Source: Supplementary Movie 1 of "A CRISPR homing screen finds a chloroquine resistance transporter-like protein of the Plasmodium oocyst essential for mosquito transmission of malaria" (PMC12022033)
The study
The authors develop a genetic screening method for the mosquito stages of the rodent malaria parasite Plasmodium berghei, then compare wild-type parasites with a knockout of one gene, crtl, which encodes a putative transporter, as oocysts develop on the midgut of Anopheles stephensi mosquitoes.

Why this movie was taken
It is the wild-type reference at day 6 after infection; companion movies show the knockout and a later day. A live oocyst on a dissected midgut in PBS was imaged on a Zeiss Axio Imager 2. The frames are a single greyscale panel, apparently transmitted light (exact contrast mode not stated), with no visible fluorescence colour. Oocysts contain granules of malaria pigment (hemozoin), which the paper describes as highly refractile; no marker labels them here. The methods say time-lapses covered 30 s; there are 30 frames, so about 1 s apart if evenly spaced. No clock or scale bar is printed.

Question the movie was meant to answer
In a living wild-type oocyst at day 6, where are the pigment granules, and how do they behave over tens of seconds?

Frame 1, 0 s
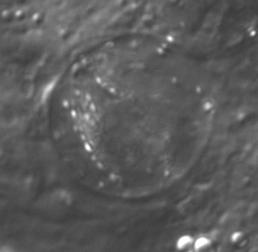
A single wild-type *P. berghei* oocyst is growing on the mosquito's midgut wall, enclosed by a smooth rounded capsule and surrounded by streaked host tissue. From other work, an ookinete crosses the midgut epithelium, settles beneath the basal lamina and becomes an oocyst, which takes up host nutrients and replicates its genome many times within a shared cytoplasm before budding sporozoites. Its hemozoin is a legacy of the blood stage: crystallised haem from digested haemoglobin, carried through gametocyte and ookinete inside membrane-bound compartments. Because the oocyst has little or no haemoglobin to digest, this pigment is mostly an inherited stock, so its placement reports how the cytoplasm and those compartments are organised.

At day 6 the oocyst is still an undivided-looking body, with no sporozoites discernible. Its probable pigment granules are unevenly distributed: many crowd into an elongated cluster on one flank, tapering into a file of single granules, while a short separate row lies nearby and a few sit near the opposite edge. Much of the central cytoplasm holds few. Such files could reflect confinement between large organelles or vacuoles, or within a shared compartment. Refractility alone cannot separate hemozoin from lipid droplets; the large bright spheres outside are probably host lipid. The coming seconds test whether granules are held, jiggle thermally or are transported.

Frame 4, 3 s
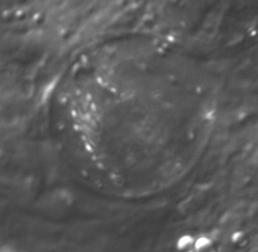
The oocyst holds its pigment in at least two mechanical states. Granules in the flank cluster, its tapering file and the short row keep almost the same neighbours and spacing across 3 s, so they are probably trapped by dense cytoplasm, organelles or a shared compartment. Two isolated granules in the upper part of the far half also stay put, so trapping does not require crowding. Other granules are loose: those between the cluster and the capsule, along the upper margin, and in the far half near the capsule change position or fade in and out every second, while the capsule and host tissue barely move, so tissue drift cannot explain this.

The loose granules often shift by a granule width or more per second, which suggests a fluid space, perhaps vacuole-like, in which they diffuse thermally. The bright granule at the far edge dims, then reappears slightly farther along the capsule, though it may be a different granule entering focus. At one frame per second I cannot follow identities reliably, so motor-driven transport or cytoplasmic flow remains possible; I see no consistent shared direction.

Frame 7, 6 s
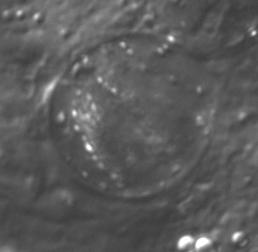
The oocyst keeps its two granule populations apart, and their layout is clearer: the mobile granules in focus lie mostly in a peripheral zone beneath the capsule. Two come into sharp view at the upper margin by 6 s after only faint spots there, one brightens between the flank cluster and capsule, and others rearrange along the lower margin. The cluster, its file and the short row still hold their neighbours, so whatever traps them persists.

This weakens my idea of a single vacuole. A fluid layer or several connected peripheral compartments would fit better, though the frames show no bounding membrane. Such a layer would probably also lie above and below the focal plane, which could explain the shifting haze over the centre.

At the far edge, a bright granule stays near the capsule at 4 s, then dims as another appears farther inward, either one granule moving or two exchanging focus. With no shared circulation evident, thermal diffusion remains the simplest explanation; tumbling crystals could add to the flicker.

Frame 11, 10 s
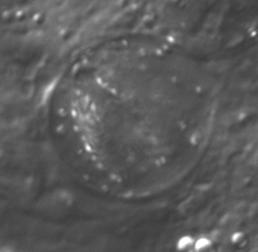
The oocyst's mobile granules are still wandering, and on the far side they reach well inside the capsule, so the fluid region is probably a set of deeper pockets rather than a thin layer. A small group there shifts along the capsule at 7 s, turns inward by 8 s, brightens lower down at 9 s, then dims as another granule shows farther in. Those steps change direction, as expected for diffusion in a confined fluid, though 1 s sampling cannot exclude weak flow. Along the lower side, one or two granules swap places each second, while two sit between cluster and capsule at 10 s, where one dominated at 6 s.

The short row and most of the file keep their layout, and the two isolated granules in the far half still hold position. The cluster stays in place but is not frozen inside: a granule in its middle has lost sharpness, and at 10 s an additional one shows on its upper, capsule-facing side. The file's lower end also rearranges slightly. Held granules may therefore still creep or change depth within their trap, and confinement may loosen where it borders fluid.

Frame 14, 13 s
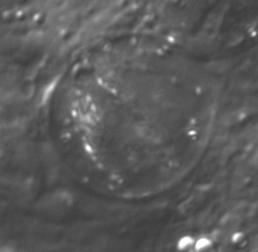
The oocyst's loose granules keep reshuffling within the same territories, which fits local diffusion in confined fluid better than circulation. Between cluster and capsule, two granules become three by 11 s, then regroup so that a close pair and a fainter one remain at 13 s. Along the upper margin, the number in focus also rises and falls, probably through exchange with other depths.

On the far side, an inner granule first shifts slightly inward, then appears to approach the capsule, while its neighbour brightens sharply at 13 s. A crystal rotating or entering best focus could produce that flash; it need not mean new pigment. A lower pair stays close while drifting outward and dimming, so its members may share a small compartment or be loosely stuck together.

The cluster core and short row remain trapped. One granule on the cluster's capsule-facing edge dims at 13 s, hinting that confinement weakens there, as at the file's lower end, although a focus change could explain it.

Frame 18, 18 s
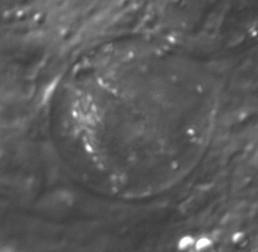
The oocyst's loose granules still move quickly but gain little ground, the pattern expected from Brownian motion in small, low-viscosity compartments. On the far side, two granules stay close yet change arrangement: one lies above the other at 14 s, their line tilts one way at 16 s and the opposite way at 17 s, and at 18 s the inner one is bright beside fainter neighbours. Such reorientation suggests granules tumbling around each other in a shared pocket, though swaps through focus could mimic it. Between cluster and capsule, a granule brightens at 14 s, but almost none are in focus by 18 s, probably because they moved to other depths.

Mobility differs even within one zone. At the upper margin a sharp granule appears at 17 s and is in nearly the same place at 18 s while its neighbours change, and along the lower side one granule keeps its place while those around it rearrange. The file and short row also hold. The edge granule that dimmed at 13 s stays dim to 18 s, whereas the brightest granule on the cluster's capsule-facing side stays bright, so the loss is local and that one granule is probably less tightly held or has tilted out of focus.

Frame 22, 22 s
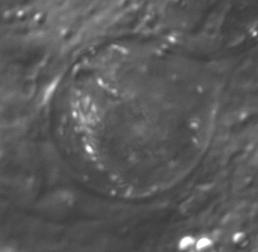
The oocyst's loose granules are still wandering within small territories, and their return between cluster and capsule supports the idea that they had only changed depth. Almost none were in focus there at 18 s, but hazy granules reappear by 19 s and several are visible at 21 s, so that space still holds pigment. The dimmed granule on the cluster's edge also brightens in place at 19 s, then fades again by 21 s, as a loosely held crystal that tilts or bobs in depth would.

At the upper margin, two separate granules at 20 s lie closer together at 21 s, and a short bright bar with two lobes lies there at 22 s, shifted slightly toward the flank. Two granules side by side would explain it, though movement during the exposure could also smear one granule into a bar. On the far side, one sharp granule at 20 s gives way to a tight clump at 21 s, with hazier granules nearer the capsule; at 22 s the clump is still compact and one of the outer granules has sharpened. I therefore see no clump breaking apart here, and cannot tell brief contact from short-lived sticking.

Most of the cluster core, the short row and the isolated upper granules hold position, as does a granule near the lower capsule, so trapping and fluid mobility coexist even at the periphery.

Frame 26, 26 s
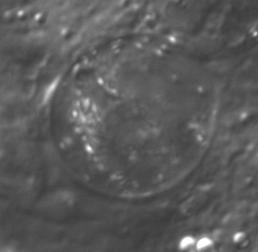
The oocyst's loose granules can meet without sticking, which supports a fluid, diffusion-dominated space. At the upper margin, two separate granules again stand where the two-lobed bar was, already apart by 23 s, so it was a brief encounter or motion blur rather than lasting aggregation. By 25 s several granules are strung along that margin, and at 26 s they have regrouped with some closely paired, so the capsule-side space probably follows the oocyst's curve and exchanges granules with other depths.

Between cluster and capsule, the granules in focus lie farther down from 23 s onward but keep regrouping there, which looks like local wandering rather than steady transport. On the far side, a loose chain at 23 s fades, two granules are distinct at 25 s, and a curved group forms by 26 s.

The cluster and short row stay trapped. By 24 s a fine curved border has become clear on the cluster's inner side, so the pigment may be wedged between the edge of a large rounded central body, perhaps a vacuole or an organelle-rich region, and the periphery. One isolated upper granule on the far side almost disappears at 24–25 s, then returns in the same place, so held granules may still rotate or shift slightly in depth, although a small focus change could also dim it.

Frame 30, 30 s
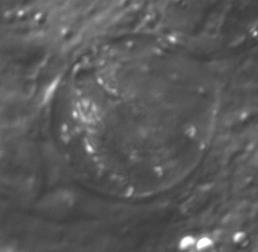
The oocyst ends the movie with both pigment populations intact: a trapped stock beside a mobile one, with no sign that mobile granules are being carried into the cluster or that it is dispersing. Between cluster and capsule, a hazy clump at 27 s gives way to distinct granules at 28 s, a loose group reaching toward the cluster at 29 s, and a pair along the capsule at 30 s. These reversals fit confined diffusion, though brief active steps could be missed at this sampling.

On the far side, a compact group spreads sideways by 28 s, regathers at 29 s and lies farther inward only at 30 s, while another granule stays near the capsule. Mobility is uneven: one upper-margin granule barely moves from 28 to 30 s, so slow and fast granules may share the periphery. Sharp granules also come into view against the lower capsule at 29–30 s, so loose pigment lies along that side too.

The file and short row hold, and the cluster core keeps its place, but granules between the core and the bright start of the file rearrange, so confinement probably loosens there. One isolated far-side upper granule dims without leaving its place. Compared with the start, the core shows a different set of sharp granules and several held granules are fainter, while host tissue stays equally sharp; slow creep within the trap or a slight change in the oocyst's depth could cause this.

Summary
A wild-type day-6 oocyst keeps its probable hemozoin, a stock inherited from the blood stage, in two mechanical states. Trapped granules form a dense flank cluster, a file tapering from it and a short separate row. The file and row largely keep their layout from 0 to 30 s, as do two isolated granules on the far side; the cluster keeps its place, but the set of sharp granules inside it slowly changes. Loose granules occupy spaces between cluster and capsule, along the upper and lower margins, and in the far half. They often shift by a granule width or more within a second, while the capsule and host tissue stay nearly still.

At the upper margin, two granules are sharp at 6 s, a short two-lobed bar replaces a pair at 22 s, and separate granules return by 23 s. On the far side, granules regroup repeatedly, with one flashing at 13 s. The space beside the cluster nearly empties from focus by 18 s and is repopulated by 21 s. Confined thermal diffusion in fluid pockets is the simplest explanation, with dense cytoplasm or organelles probably trapping the rest. One granule on the cluster's edge flickers in place, and by 30 s granules between core and file have rearranged, so the trap is not uniformly rigid.

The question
The movie answers this partly. Location is clear within one focal plane: pigment is concentrated in a flank cluster, file and short row, with scattered granules mostly towards the periphery and few sharp ones in the centre (0, 6 and 30 s). Two behaviours are also clear: some granules hold position, while loose ones rearrange beside the cluster, at the margins and on the far side (compare 6, 13, 22 and 30 s). About two-fifths of the bright area within the oocyst stays at fixed positions; in the study's single wild-type day-8 movie the share is about four-fifths, and in its day-6 knockout movie about a quarter, with loose granules in rounded patches. The authors describe some granules as stationary and others as presumably Brownian, which fits, but the mechanism is not settled. Sampling at about 1 s loses identities, depth is unseen, and hemozoin is unlabelled. I see no sustained directed transport, but brief active steps could be missed. One oocyst cannot show how typical this is.

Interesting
1. Even isolated granules can be held, while loose ones move nearby. Trapping may therefore depend on local compartments or attachment rather than crowding. I am fairly sure of the contrast, but unsure of its cause. Fast tracking with a membrane marker, followed by electron microscopy of the same oocyst, could test it.

2. The centre holds few sharp granules throughout, though hazy signal persists there, and a fine curved border shows on the cluster's inner side late in the movie (clear by 24 s). Nuclei, large organelles or a vacuole may exclude pigment and push it into the curved file, or granules may lie at other depths. I am moderately sure of the pattern in this plane, less of the border's identity. Three-dimensional imaging with DNA and membrane dyes would separate these options.

3. Far-side granules stay close while changing arrangement (14–18 s), and one flashes at 13 s. They may share a small fluid compartment and tumble as crystals, but exchange through focus could look similar, so confidence is low. High-speed polarised-light imaging would identify birefringent crystals and their rotation. Mean-squared displacement, compared with and without ATP depletion or cytoskeletal inhibitors, would test for active motion.

